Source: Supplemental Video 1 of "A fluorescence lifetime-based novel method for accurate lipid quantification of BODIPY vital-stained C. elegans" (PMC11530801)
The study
The authors feed living C. elegans the dye BODIPY 493/503, which stains lipid droplets and also lysosome-related organelles (gut granules), and use fluorescence lifetime imaging to study the two kinds of signal.

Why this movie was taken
It is an example of live time-lapse imaging with this staining. The worm is a day-1 adult daf-22(ok693) mutant, stained with 8 µM BODIPY and anaesthetised with levamisole. It is a single-panel Tau contrast image: brightness shows fluorescence intensity and colour shows lifetime, green longer and blue shorter. The authors read green bodies as lipid droplets and blue bodies as lysosome-related organelles. Each image is a maximum projection of four 0.99 µm layers, taken with a 63× objective. The methods give one image every 3.8 s for 30 time points; the file has 39 frames, about 23 distinct, so the exact time of each frame is uncertain. No clock or scale bar is visible in the first and last frames.

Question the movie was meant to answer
What, if anything, do individual lipid droplets do over time in position, size, number and contact with neighbours?

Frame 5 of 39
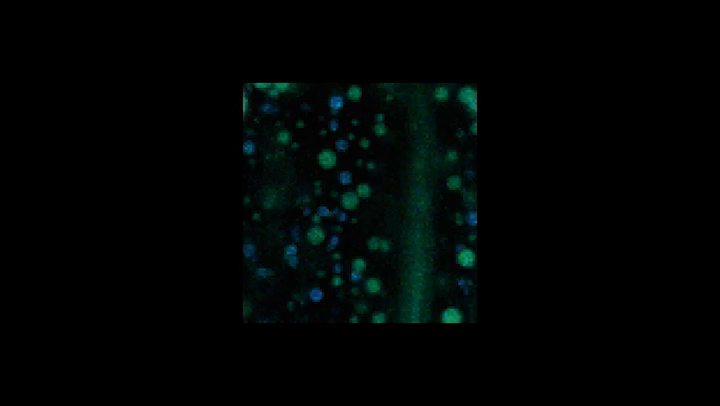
This is probably the intestine of a living adult worm, the main fat depot of *C. elegans*. Its cells store neutral lipid in droplets, each an oil core under a phospholipid monolayer, and also carry lysosome-related organelles, acidic compartments that store and degrade material. Droplets normally grow by local lipid synthesis, lipid transfer or fusion, and shrink by lipolysis or lipophagy. DAF-22 is a peroxisomal thiolase that completes β-oxidation of certain long-chain fatty acids; in other work its loss enlarges intestinal droplets. Levamisole paralyses the body muscles, so the movie can test whether individual droplets move, touch, fuse or change size within minutes.

At the start, the cells hold many separate, round, long-lifetime droplets, from barely resolved specks to bodies several times wider, as expected for mixed small and enlarged stores. Short-lifetime lysosome-related organelles lie scattered among them, so BODIPY is reporting two distinct compartments. The diffuse, droplet-free band running between the droplet-bearing regions is probably the gut lumen. Several droplets sit in pairs, and one adjoins a lysosome-related organelle, but the projection can make organelles at different depths appear to touch. One frame cannot show whether these neighbours are tethered, exchanging lipid or merely close.

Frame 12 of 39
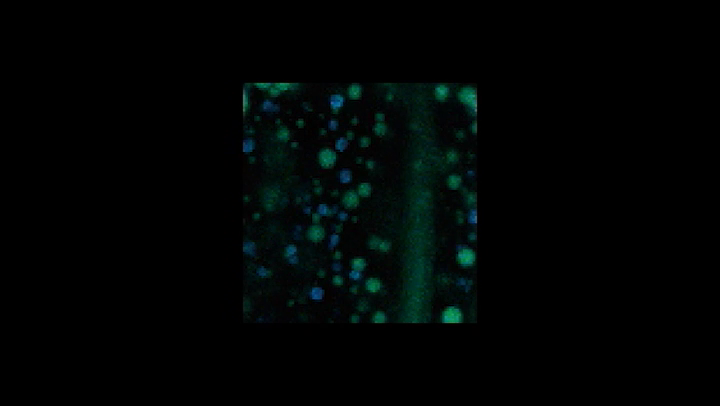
The intestinal cells keep their fat stores in place over what are probably two new time points, about 8 s if the images are consecutive. Many droplets and lysosome-related organelles shift slightly in the same direction and keep their order, so the tissue is probably drifting or relaxing as a whole, with little independent transport. A free micrometre-sized droplet in watery fluid would wander visibly even in this time, so crowded cytoplasm, the cytoskeleton or contacts with other organelles probably hold these in place.

The closely spaced droplet pairs stay as two bodies, and the large droplets keep their size, so I see no fusion or measurable lipolysis. One member of the pair nearest the presumed lumen dims, more likely by moving out of the thin imaged depth than by losing lipid. The droplet beside a lysosome-related organelle stays next to it, and each keeps its own lifetime. This fits a lasting association, but shared confinement would look the same, and nothing here shows lipophagy.

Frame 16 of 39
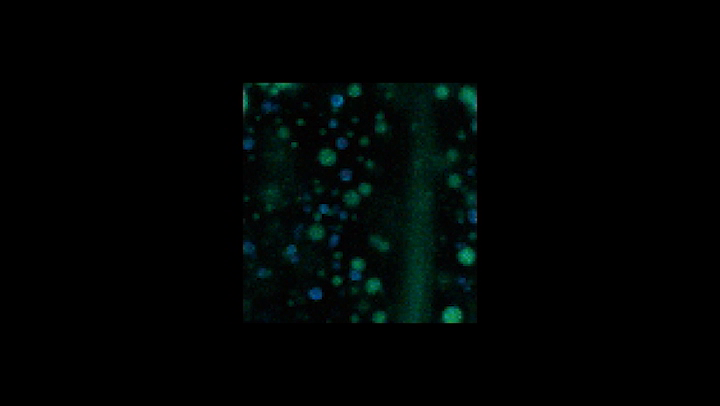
The intestinal cells hold their fat stores almost unchanged, over what is probably just one new time point, a few seconds. Most organelles in the upper tissue shift slightly together, while those lower down barely move or slip the other way. This unevenness suggests the tissue is deforming slightly, although distortion during scanning could look similar, and I see no convincing directed transport.

The droplet pair nearest the presumed lumen now looks like one elongated body with two lobes, because the pair has tilted and the dip between its members has filled in. Two droplets overlapping in the projection, or pressed together, is the likelier reading. Fusion cannot be dismissed on shape alone: in cultured cells where drugs triggered fusion, about three quarters of merging pairs were spherical within 10 s, but the rest took from 10 s to several minutes (PMC3009727). A joined pair would have to keep rounding up, whereas an overlapping pair could separate again. The other clear pairs remain double, including the large central pair, whose members are still plainly separate. The droplet and its adjoining lysosome-related organelle also stay together with distinct lifetimes, but a few seconds is too short to rule out slow lipid transfer or lipolysis.

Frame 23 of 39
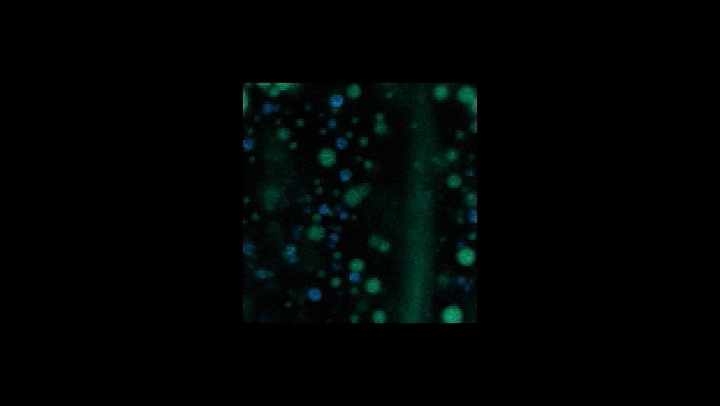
Two neighbouring droplets in the intestine, the large pair at the centre of the droplet field, are probably starting to fuse. At first they are separate spheres in light contact. One time point later their centres are closer and a broad bridge fills the gap between them, as an opening neck would do, although overlap at different depths could look similar. Now the smaller one is only a faint, striped extension of the larger. The striping suggests this frame mixes two time points, so the tapered shape is not a real intermediate, but the smaller droplet is probably disappearing within one imaging step. That is too abrupt for slow lipid transfer or lipolysis. If the oil cores have merged, the product should round up, lie between the old centres and be about 15% wider than the larger parent. If the smaller droplet slid above, below or out of the imaged depth, no such growth should follow.

Elsewhere, the pair nearest the presumed lumen keeps two lobes, with a slightly clearer dip between them, which favours overlap over fusion there. One elongated lysosome-related organelle now looks more clearly like two bodies. It already had a bright end and a fainter tail at the start, so overlapping neighbours are likelier than division.

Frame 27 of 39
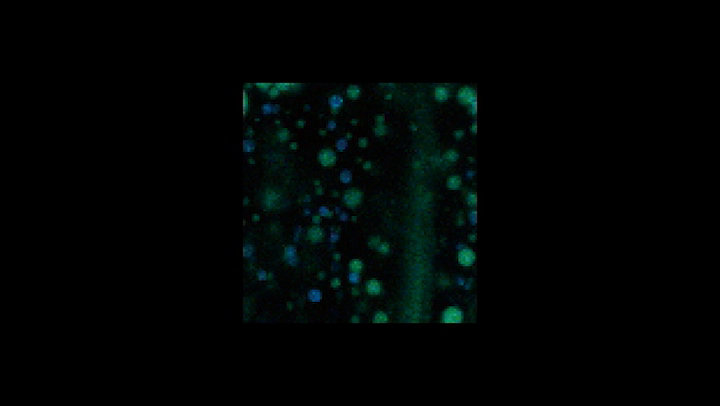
The pair at the centre of the intestinal droplet field has become one lipid droplet, and fusion is now the best explanation. The merged body is briefly oval, extended toward where the smaller droplet lay, and then becomes nearly round, roughly 10–15% wider than the larger parent, about what volume conservation predicts. Its projected signal also stays higher than the larger droplet alone should give. No remnant of the smaller droplet reappears. Once the two monolayers join, surface tension should pull the shared oil into a sphere. The bridged, oval and nearly round stages probably span only two imaging steps, under 10 s, a normal pace for droplets fusing in cells: drug-triggered pairs in cultured cells mostly round within 10 s (PMC3009727), and droplets in a different worm mutant merged within 30 s (PMC4978895).

The case is not closed: size is hard to measure at this resolution, and the final centre lies close to the larger parent's, so one droplet sliding behind the other remains possible.

The other clear pairs stay double, so contact alone does not lead to fusion. The two-lobed lysosome-related organelle shows no sign of its parts moving away from each other, weakening the earlier suggestion of division.

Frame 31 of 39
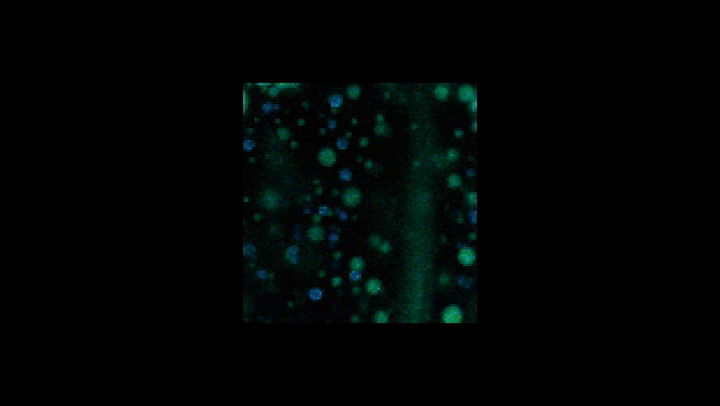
The merged droplet at the centre of the intestinal field remains a single, nearly round body of about the same width, with no second lobe or smaller droplet reappearing beside it. This is what fusion predicts: once two oil cores share one monolayer, the sphere is the lowest-energy shape and the change is effectively irreversible. The support is modest, because the interval probably adds only one new time point, and a droplet hidden behind the other could also stay out of sight that long.

The rest of the fat store shifts slightly, mostly in one direction, reversing the shift of the step before, so the tissue is probably still drifting or rocking. The pair nearest the presumed lumen keeps its two lobes at the same spacing and with the same shallow dip between them, so it shows no progress toward one sphere. The droplet and its adjoining lysosome-related organelle move together and keep distinct lifetimes, which fits tethering or shared confinement, with no sign of the droplet being engulfed. The two-lobed lysosome-related organelle has not divided; its fainter part is weaker than before, probably through a small change in depth.

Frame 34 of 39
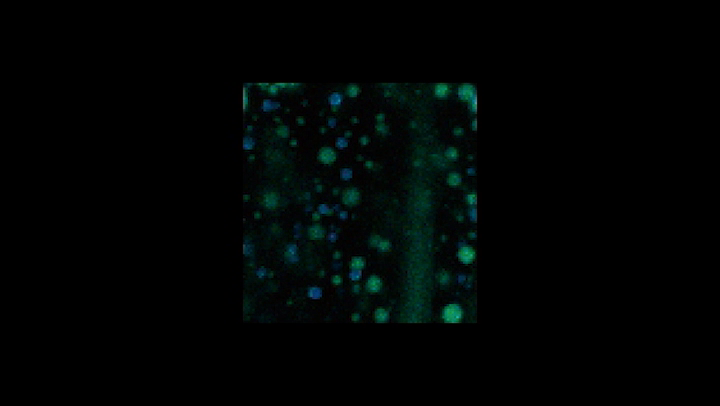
The intestinal cells again hold their fat stores nearly constant over what is probably one new time point. The merged droplet at the centre stays single and round with no second body re-emerging, which adds slightly to the case for fusion.

Most organelles shift a little in one shared direction, but unevenly: the large droplet beyond the droplet–lysosome-related organelle pair moves further than most, while a blurred droplet on the side away from the presumed lumen slips slightly the other way. Gentle shear of the tissue is a likelier cause than motor-driven transport, though scanning distortion could contribute.

In the pair nearest the presumed lumen, one lobe shifts while the other barely moves, so the pair tilts slightly. Two separate droplets in loose contact, or overlapping at different depths, could do this. The droplet and its adjoining lysosome-related organelle remain together with distinct lifetimes, and I see no sign of lipolysis or lipophagy.

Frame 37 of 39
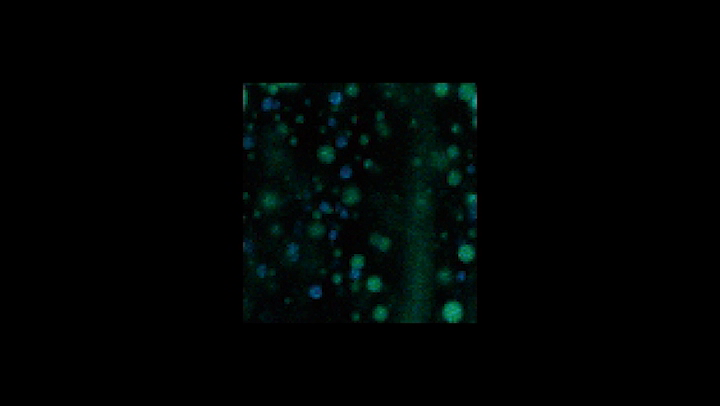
The intestinal cells keep their main fat stores unchanged over one probable time step, while the tissue seems to shift slightly in depth as well as sideways. A faint droplet on the side away from the presumed lumen becomes clearer, while across the lumen a tiny body beside a lysosome-related organelle disappears as that organelle brightens. Such opposite changes within seconds fit movement through the thin imaged depth better than lipid synthesis or degradation.

Small bodies can therefore vanish in one step without fusing, which keeps that alternative open for the central pair. Still, the droplet lost there was much larger, and the merged droplet stays single and round while many neighbours shift around it, so fusion remains the better reading.

The pair nearest the presumed lumen keeps its two lobes. The droplet and its adjoining lysosome-related organelle also stay together with distinct lifetimes, so contact again produces no visible mixing.

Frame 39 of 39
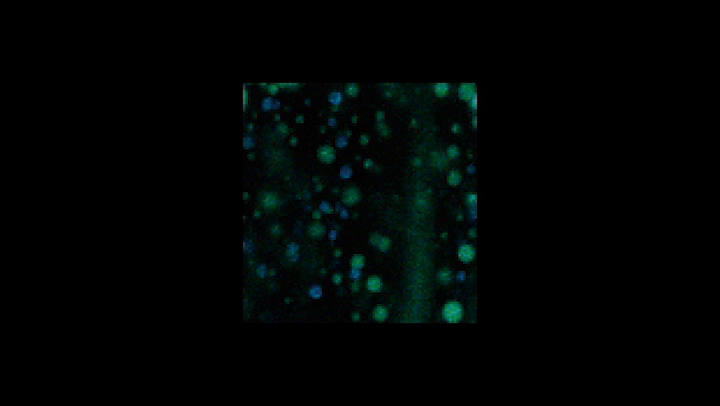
The fat stores show no change here: every droplet and lysosome-related organelle looks identical down to its fine grain, so these frames probably repeat a single recorded image. Their stillness therefore adds no evidence for stability or for fusion.

The movie ends with an intestine that mostly holds its droplets at constant size and in fixed order while the tissue drifts. The one lasting change in number is the central pair, which became a single round droplet, probably by fusion, although concealment in depth is not excluded. The pair nearest the presumed lumen remains two-lobed, and the droplet beside a lysosome-related organelle keeps its own lifetime, so closeness alone does not make these organelles merge. Probably their monolayers and surface proteins keep the oil cores apart, but neither is labelled here. Slow lipolysis or lipid transfer could go unseen over so short a recording.

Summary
Cells, probably of the *daf-22* worm's intestine, keep neutral lipid in droplets, each an oil core under a phospholipid monolayer, among lysosome-related organelles with their own BODIPY lifetime. The file holds about ten distinct images, each repeated for several frames. If these were consecutive and 3.8 s apart, the movie spans only about 35 s; if images were skipped, it is longer.

For the first 11 s or so (to frame 16), both organelle types keep their order while the tissue drifts slightly. At about 15 s (frame 20) the large central pair moves closer and a bridge fills the gap. By the next image, about 19 s (frame 24, mixed into frame 23), one oval body remains. It is nearly round by about 23 s (frame 27) and persists to the end. Fusion is the best explanation, and the authors' caption describes the movie as two small droplets fusing into a larger one. Surface tension pulls joined oil cores into a sphere, and this pace matches fusion in cultured cells, where most drug-triggered events finish within 10 s (PMC3009727). Concealment in depth is not strictly excluded.

Other clear pairs stay double. Later, some bodies sharpen while others fade, which fits tissue moving through the thin imaged depth. I saw no clear directed transport, lipolysis or lipophagy; slow exchange would be undetectable.

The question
The movie answers it partly. Position: droplets mostly move together by about a quarter of a large droplet's width, sometimes reversing direction (frames 16, 27, 31, 37), as expected for tissue drift; in the central pair the centres also draw about 15% closer before merging (frames 5 to 20). Size: most stay constant within resolution; the central droplet is about 10–15% wider than the larger parent just after merging (frames 24–31), where volume conservation predicts about 15%. It then looks slightly narrower (frames 34–37), but so does a neighbour that dims with it, so depth drift is the likely cause. Number: the central pair goes from two bodies (frames 5–20) to one (frames 24–39), probably by fusion. Other apparent gains and losses fit depth drift. Contact: the pair nearest the presumed lumen and the droplet–lysosome-related organelle pair persist throughout without visible merging. The thin projection, coarse timing and single event prevent proof of fusion or an estimate of its rate.

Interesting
1. Just after merging, the central droplet lies about a fifth of the way from the larger parent toward the smaller, then nearer still to the larger parent's position, although free fusion should place it about 30% of the way. Organelle contacts may anchor the larger droplet, or the smaller one may have slipped out of view. Confidence is moderate for the offset, low for anchoring. Fast volumetric imaging with a droplet-surface marker would separate these.

2. The pair nearest the presumed lumen tilts by about 25° early on, then partly back, while its spacing fluctuates without a lasting approach and it never merges. Surface proteins may block fusion, or the droplets may lie at different depths. Confidence is high for the tilt, low for its cause. Three-dimensional imaging, then perilipin (PLIN-1) loss, could test this.

3. One droplet and its neighbouring lysosome-related organelle move together and keep distinct lifetimes. This could be a tether, perhaps preceding lipid transfer or lipophagy, or shared crowding. Confidence is high for persistence, low for tethering. Longer tracking against randomly chosen neighbours, electron microscopy of the contact, and lysosomal lipase mutants could test it.

